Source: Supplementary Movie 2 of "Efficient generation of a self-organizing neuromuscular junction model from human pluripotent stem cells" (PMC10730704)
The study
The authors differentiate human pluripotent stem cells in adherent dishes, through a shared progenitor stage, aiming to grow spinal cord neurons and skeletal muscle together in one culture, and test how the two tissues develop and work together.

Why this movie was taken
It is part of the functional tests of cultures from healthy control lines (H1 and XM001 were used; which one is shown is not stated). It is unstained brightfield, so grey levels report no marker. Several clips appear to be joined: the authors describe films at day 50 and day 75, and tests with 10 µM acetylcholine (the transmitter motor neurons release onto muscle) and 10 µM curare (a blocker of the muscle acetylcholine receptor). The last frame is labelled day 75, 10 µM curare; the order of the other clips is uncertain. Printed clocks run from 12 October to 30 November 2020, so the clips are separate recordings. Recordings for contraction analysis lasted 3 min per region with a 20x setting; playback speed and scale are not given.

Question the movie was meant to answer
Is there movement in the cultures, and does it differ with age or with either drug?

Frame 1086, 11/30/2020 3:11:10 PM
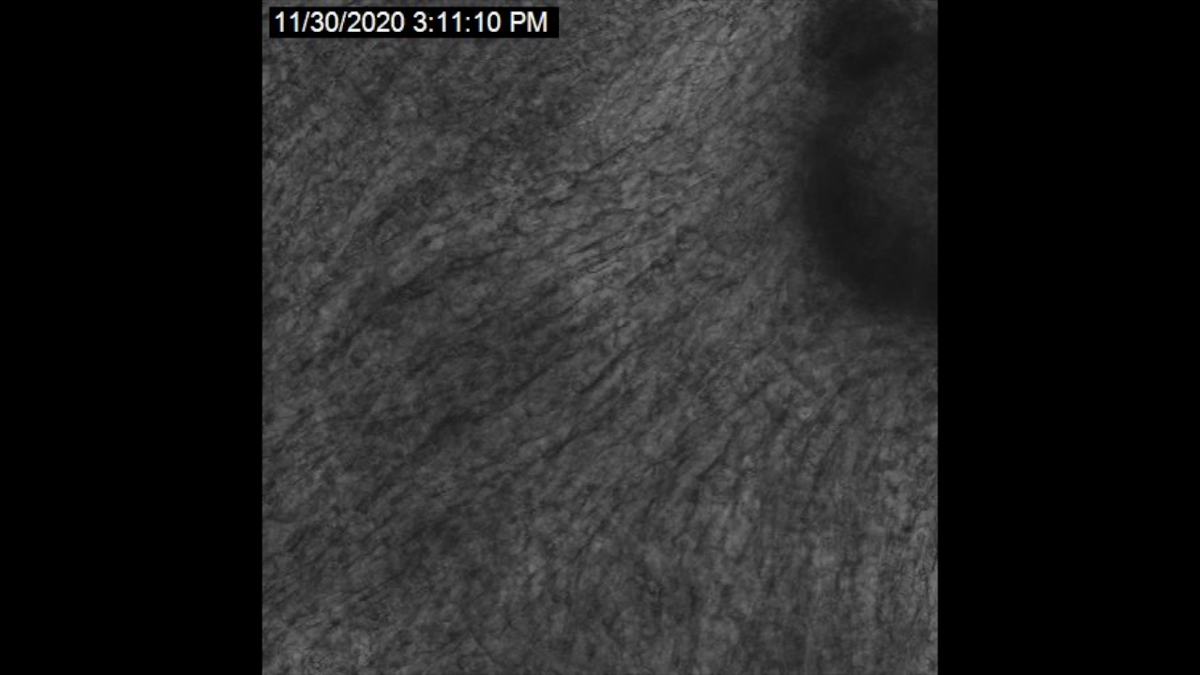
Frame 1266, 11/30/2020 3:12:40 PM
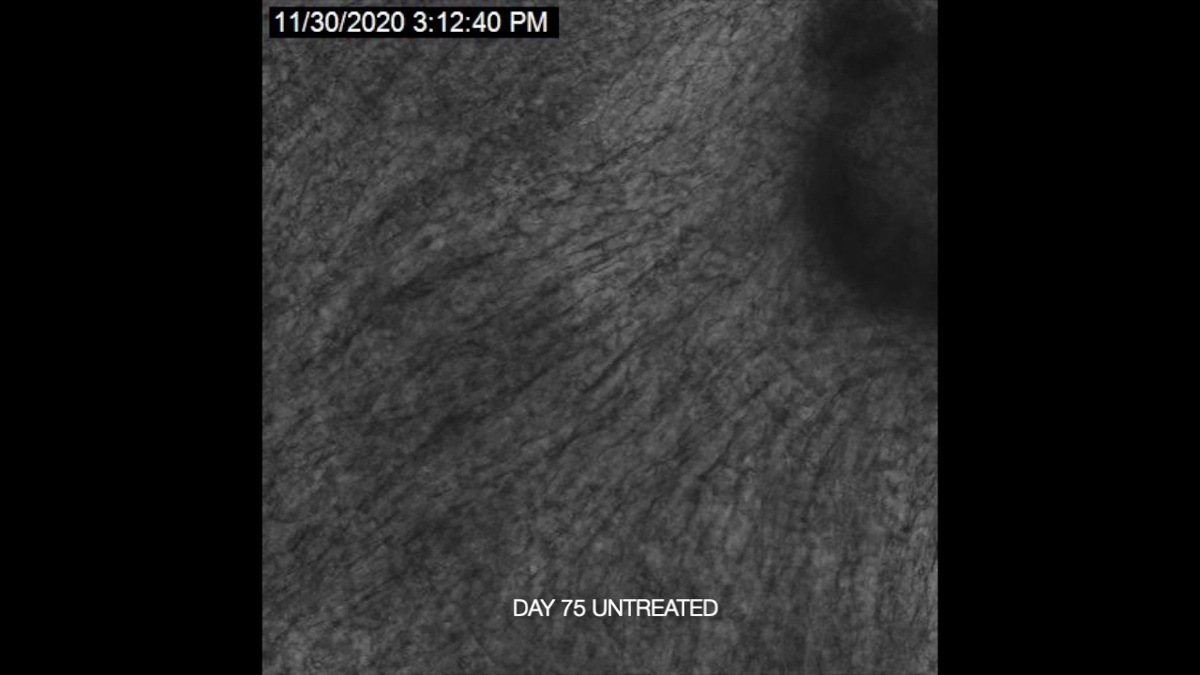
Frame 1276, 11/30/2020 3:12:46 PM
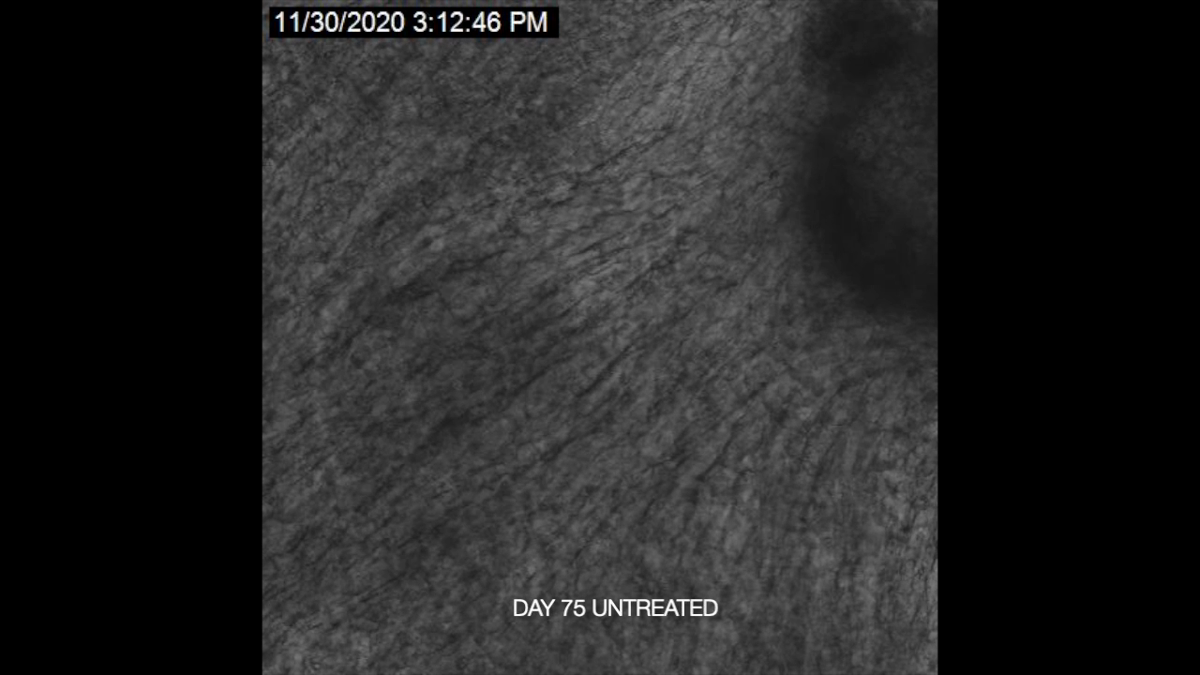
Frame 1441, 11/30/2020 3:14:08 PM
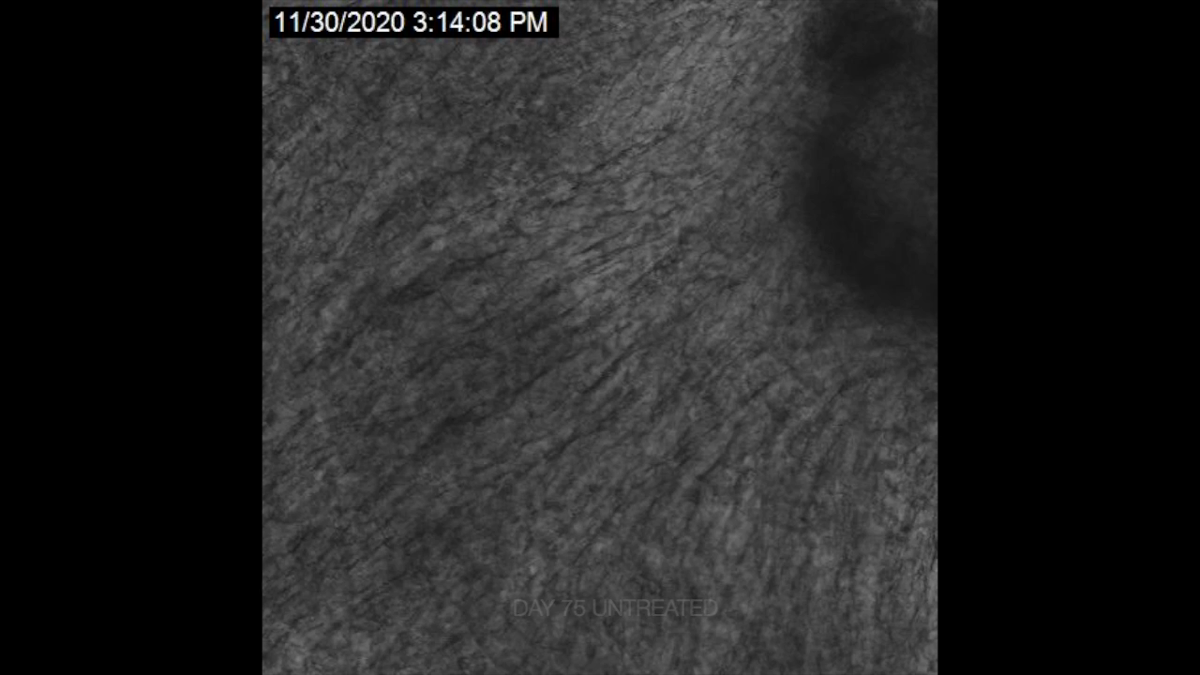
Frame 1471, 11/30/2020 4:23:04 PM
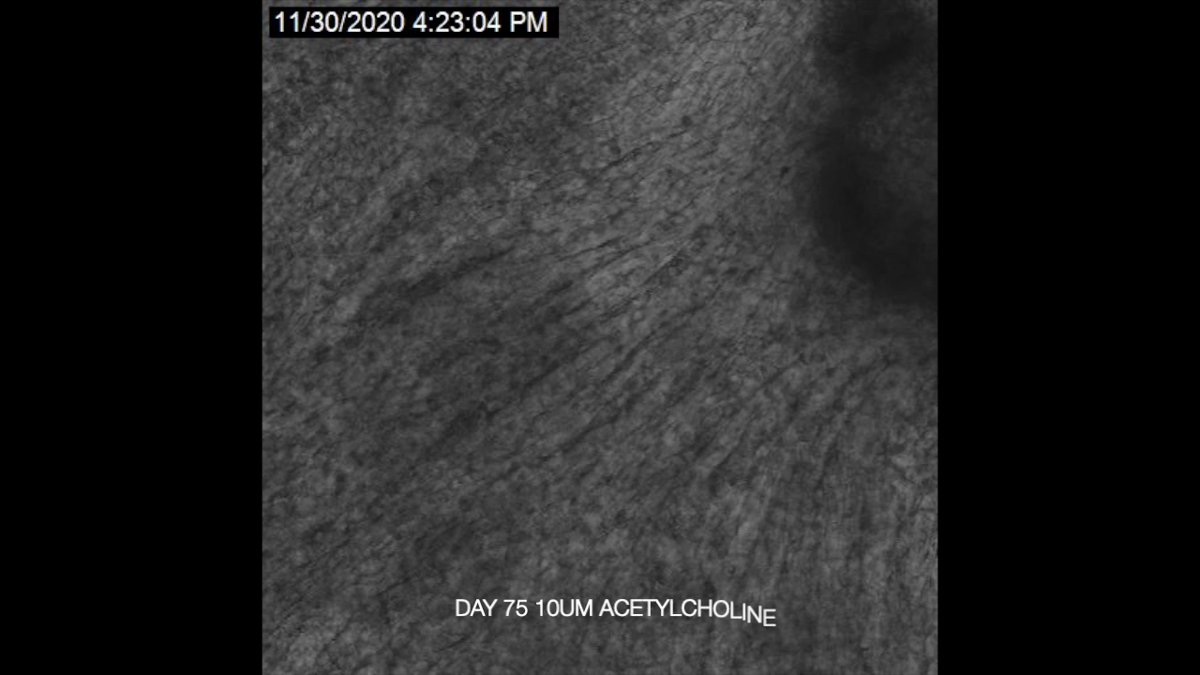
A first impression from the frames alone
Acetylcholine goes with fewer but larger contractions that share one direction, not with faster twitching. Seen: untreated tissue made about nineteen small pulls from varying sites in three minutes. In acetylcholine the same region made about a dozen pulls, the largest about four times the biggest untreated one, nearly all with the same direction and convergence pattern. The two sampled peaks near frames 1543 and 1676 deform the layer in almost the same way. Known: bath acetylcholine acts on muscle receptors but can also excite neurons through nicotinic or muscarinic receptors. Inference: the transmitter may couple independent units into one ensemble, through synchronized motor neuron bursts, gap junctions between immature myotubes, or a shared rise toward threshold. A simple increase in excitability would have been expected to raise the rate as well. One region and a 69-minute gap limit the claim.

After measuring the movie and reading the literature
Acetylcholine goes with bigger pulls, same axis
In one 75-day human nerve-muscle culture, pulls were several times larger in the acetylcholine recording than in the one before it, but they ran along an axis that most untreated pulls (12 of 19) already followed, and they were not clearly fewer.

What is missing comes first: no vehicle recording, no second region, no calcium or blocker test. Everything below concerns one field at day 75, filmed untreated and, 69 minutes later, in acetylcholine. That the drug caused the change, and how, is untested.

The first reader proposed that acetylcholine turns scattered small pulls into fewer, larger pulls sharing one direction, perhaps by coupling independent units.

Larger is real in this pair. With a flow method checked on imposed warps, the largest pull rose from 2.4 to 11 px rms, or from 5.4 to 18 px at the most mobile point. The curare clip is still.

Fewer is not established: 19 against 17 pulls at one threshold (p=0.87). Frames are 2 s apart, so twitches are missed.

One direction is there but is not a gain. The leading pattern before the drug matches the one after it (cosine 0.91). Twelve of 19 untreated and 12 of 17 acetylcholine pulls follow the acetylcholine pattern (p=0.73); all large pulls do, 5 of 5 and 12 of 12; no small acetylcholine pull does, 0 of 5. The first reader's own refuter, the same pattern at lower amplitude, is met.

Some measurements favour the first reader. The leading pattern carries 94% against 76% of variance, the pulling site scatters less and the active field is wider (p=0.01). The largest acetylcholine frames, scaled down with noise added, remain more unified than untreated active frames (0.74 against 0.56). Others speak against it: all active frames weighted equally give 79% against 76%, and the matched local-source comparison gives 0.52 against 0.56, in a test that scores a truly single pattern at 0.87. The area difference is lost for smaller pulls. Stronger recruitment of an aligned, mechanically joined sheet is my preferred reading, by inference; coupling is not excluded.

It does not repeat. The day-50 pair has more, smaller, varied pulls with acetylcholine (2 against 7), although the paper's day-50 trace rises. SMA tissue barely responds.

The paper reports the amplitude increase, Fig 3e plots sparser, taller peaks, and a reviewer called contraction 'rather decelerated'. The supplement search found no acetylcholine data. Direct cholinergic action on human stem-cell myotubes is known, and muscarinic control of spinal output is known in mouse. What is new is only a spatial measurement with no clear gain in shared direction.

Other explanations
1) Acetylcholine couples independent units (synchronised motor-neuron bursts or gap junctions). FOR: raw mode share 94% vs 76%; large frames more unified even when scaled; wider field. AGAINST: the first reader's own refuter is met, since 12/19 untreated pulls already share the pattern; direction counts do not differ (p=0.73); 0/5 small acetylcholine pulls follow the pattern; elastic drag makes strong pulls look unified. No calcium or blocker test exists. Likelihood 0.18.
2) Time, warming, medium change or burst variability over 69 min, not the drug. FOR: no vehicle arm; untreated participation ratio differs between halves (1.88 vs 1.53); day-50 pair shows smaller pulls with drug. AGAINST: the paper reports an acetylcholine amplitude increase in its recordings. Likelihood 0.16.
3) Imaging artefact (drift, refocus, tracking). AGAINST: curare clip of the same field is flat; synthetic warps recovered. Likelihood 0.01.
4) Undersampling at 2 s per kept frame: affects event counts strongly and peak heights somewhat; it acts alongside any of the above.

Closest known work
Nearest: PMC10730704 (source, opened), same cultures and drug, amplitude increase reported and sparser taller peaks plotted. Left as new: only the spatial measurement, which shows no clear gain in shared direction. PMC4672046 (opened): human stem-cell nerve-muscle cultures; carbacholine depolarises myotubes and 100 uM acetylcholine raises their calcium; no contraction-direction result in the passages read. PMC6773880 (opened at passages): M2 and M3 receptors modulate amplitude, frequency and stability of mouse spinal locomotor output; makes a network route possible, no muscle sheet. PMC6053244 (abstract only): muscarinic activation triggers a slow burst rhythm in newborn rat thoracic cord. PMC8346474 and PMC6516829 (abstracts only): human neuromuscular models, nothing on this in what was shown.

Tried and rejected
Single-scale flow saturated on large pulls; replaced after a warp test. Raw variance modes are dominated by a few large events; repeated with equal weights and with amplitude and noise matching. The unweighted Laplacian favoured the first reader (4.65 vs 1.77); equal weighting and matching over all active frames removed the gap, but restricting to large acetylcholine frames brings one back. Positive control of that test: a single fixed pattern scores 0.87 at >0.8 px and 0.93 at >1.2 px, so its null is informative. Registration between clips is uncertain (image correlation 0.06); shifting the mode map by up to 3 nodes raises cosine only to 0.92, but the cross-clip Laplacian cosine of 0.39, which speaks for different source sites, may suffer from it. Optogenetic movie as a positive control: light-period pulls have median pair cosine 0.92, 0.69 after curare washing, no events under curare.

